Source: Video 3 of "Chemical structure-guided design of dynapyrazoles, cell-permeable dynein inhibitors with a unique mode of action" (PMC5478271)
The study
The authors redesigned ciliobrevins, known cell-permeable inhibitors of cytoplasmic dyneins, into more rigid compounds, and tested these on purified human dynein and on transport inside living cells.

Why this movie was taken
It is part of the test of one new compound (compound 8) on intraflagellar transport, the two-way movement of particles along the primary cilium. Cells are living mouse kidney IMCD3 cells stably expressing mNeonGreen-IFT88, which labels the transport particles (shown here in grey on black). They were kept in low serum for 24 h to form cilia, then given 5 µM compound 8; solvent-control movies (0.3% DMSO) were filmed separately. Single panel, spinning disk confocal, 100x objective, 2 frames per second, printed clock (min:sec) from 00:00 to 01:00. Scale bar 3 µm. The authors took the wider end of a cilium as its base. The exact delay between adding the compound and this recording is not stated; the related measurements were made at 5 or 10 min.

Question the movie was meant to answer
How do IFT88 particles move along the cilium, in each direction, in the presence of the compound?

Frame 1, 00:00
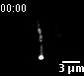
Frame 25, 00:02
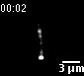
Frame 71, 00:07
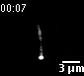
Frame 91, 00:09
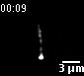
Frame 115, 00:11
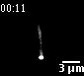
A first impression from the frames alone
A subterminal IFT88 pool condenses and disperses repeatedly at one site. Seen: IFT88 is compact and bright near 4.4 µm at 00:02 to 00:05, stretched by 00:07 to 00:11, compact again at 00:22 to 00:25, broken up by 00:27, compact at 00:30 and loosened by 00:32. Outward trains arrive just before at least two of the condensations, and signal then spreads toward the tip. Established: trains are normally remodelled for return at the tip, and doublets can end before the tip in primary cilia. Inference: trains may queue or exchange at a structural transition and leave in bursts. Axial focus changes and chance overlap of trains could mimic part of this.

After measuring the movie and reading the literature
Arriving cargo trains brighten a slow ciliary band
In one cilium treated with a dynein blocker, a slow band of transport protein short of the tip brightens mostly as outgoing trains arrive; early arrivals are not seen to go on to the tip, later ones are, and the band then drifts back toward the base.

What is missing first: the stop-or-pass test could not be made in solvent cilia, because the detector failed there (1 of 4 trains passing an ordinary point); no axoneme marker or 3D focus exists; and everything below on arrivals is one cilium.

The reader saw something real. For half a minute an unsaturated IFT88 band lies about 4.4 µm from the base, short of the tip, and 5 of its 7 brightness maxima fall on the same pixel. Its content rises with its peak (rho 0.70), so it gains and loses material instead of only sharpening.

Arrivals explain most of it. A predictor built only from outgoing signal nearer the base gives r=0.64 before 39 s, above all 63 shifts, unchanged without the strongest event; run inward it gives 0.03. Five of 7 maxima lie within 1 s of an arrival. That count is weaker evidence: before 39 s it is not significant (p 0.12), the 38 s maximum has no arrival, and after 39 s the predictor reaches only p=0.09. Other slow bands also brighten with arrivals.

Counting passages changed my view. None of 5 trains before 22 s is seen beyond the band, while 3 of 4 later ones are; at an ordinary shaft point in the same cilium 6 of 6 pass. Three early trains are faint, but two are as strong as one that passes. Meanwhile the band gains and the tip empties, until train C at 25 s reverses both. So the reader's idea of queueing or exchange is partly supported for the first 22 s. A tilt hiding the distal end is not excluded: its visible edge retreats gradually before 26 s, although the base shows no step then. Release in bursts is not shown, since the distal total changes little. A fixed structural transition is unlikely, as later trains pass and the band slides to 3.6 µm by 42 s.

That the band is dynein-slowed retrograde material is inferred. The other treated cilium has a strong slow band; the two solvent cilia have none as strong, but one has a weak band 1 µm short of its tip.

The source Figure 4C plots what matches this cilium, with slow retrograde tracks from the band and early outgoing tracks ending at it; the text I read does not discuss this. Stationary IFT88 in IMCD cells and mid-cilium stalling and reversal elsewhere are in print. What is left is one example of a stop-then-pass change.

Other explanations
1. Pure overlap of passing trains with a static band. For: C, D and F pass. Against: 0 of 5 early trains seen to pass, although the control site gives 6 of 6. About 30% as the whole account.
2. Temporary queue or early turnaround, then release. For: early stop and later pass, pool gain with tip loss, slow inward tracks from band level. Against: distal total stays within 1780-2467 from 18 to 35 s with no clear burst beyond train C itself; release may be just C plus a baseward departure. About 50%, compatible with the best explanation.
3. Fixed structural transition (doublet end). Against: 3 of 4 later trains pass and the band leaves from 39 s. No axoneme marker; about 5%.
4. Focus or tilt hiding the tip before 26 s. For: base dims gradually, visible outer edge retreats 5.83 to 5.06 µm over 0-25 s, transverse width correlation. Against: no base step at 26 s and the tip lights with a tracked train; the base cannot exclude a tilt of the distal part. About 15-20% for the early stops; small for the maxima.
5. Saturation or repeated frames: excluded.

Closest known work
Nearest: PMC5478271 (opened, source): same cilium plotted, slow retrograde tracks, early outgoing tracks ending at the band; no statement about stopping or refilling.
PMC5451262 (passages opened): IFT88-YFP in IMCD cells also in 'stationary aggregates' without inhibitor. Same protein and cell line; no arrival or passage analysis there in passages read.
PMC4284812 (passages opened): mouse olfactory cilia show stalling/restarting, mid-cilium reversal, fusion and rare opposing-train collision. Same kind of event; other cell type, no inhibitor.
PMC5662288 (passages opened): Chlamydomonas trains split and mix at the tip; stops before it very rare.
PMC11770126 (passages opened): stops at train crossings in Chlamydomonas VashL mutants.
Left as new: in one treated cilium, a change at about 25 s from early trains not seen beyond the band to later trains passing it. Other hits seen as abstracts only.

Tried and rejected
My first reading that trains simply run through was narrowed after counting: 3 of 9 trains seen beyond the band. Pure sharpening at constant content: rejected. Saturation, repeated frames: rejected. Focus step at 26 s: not seen in base, distal tilt not excluded. Reversed predictor null (r=0.03). Simple upstream cross-correlation only 0.34 at 2 s lag. Predictor in other movies weak (r 0.16-0.36). Single-train additivity inconclusive. Solvent passage control failed (1 of 4 at 3.4 µm, no usable detections at 4.3 µm). Transverse width correlation (rho -0.57) left unexplained.

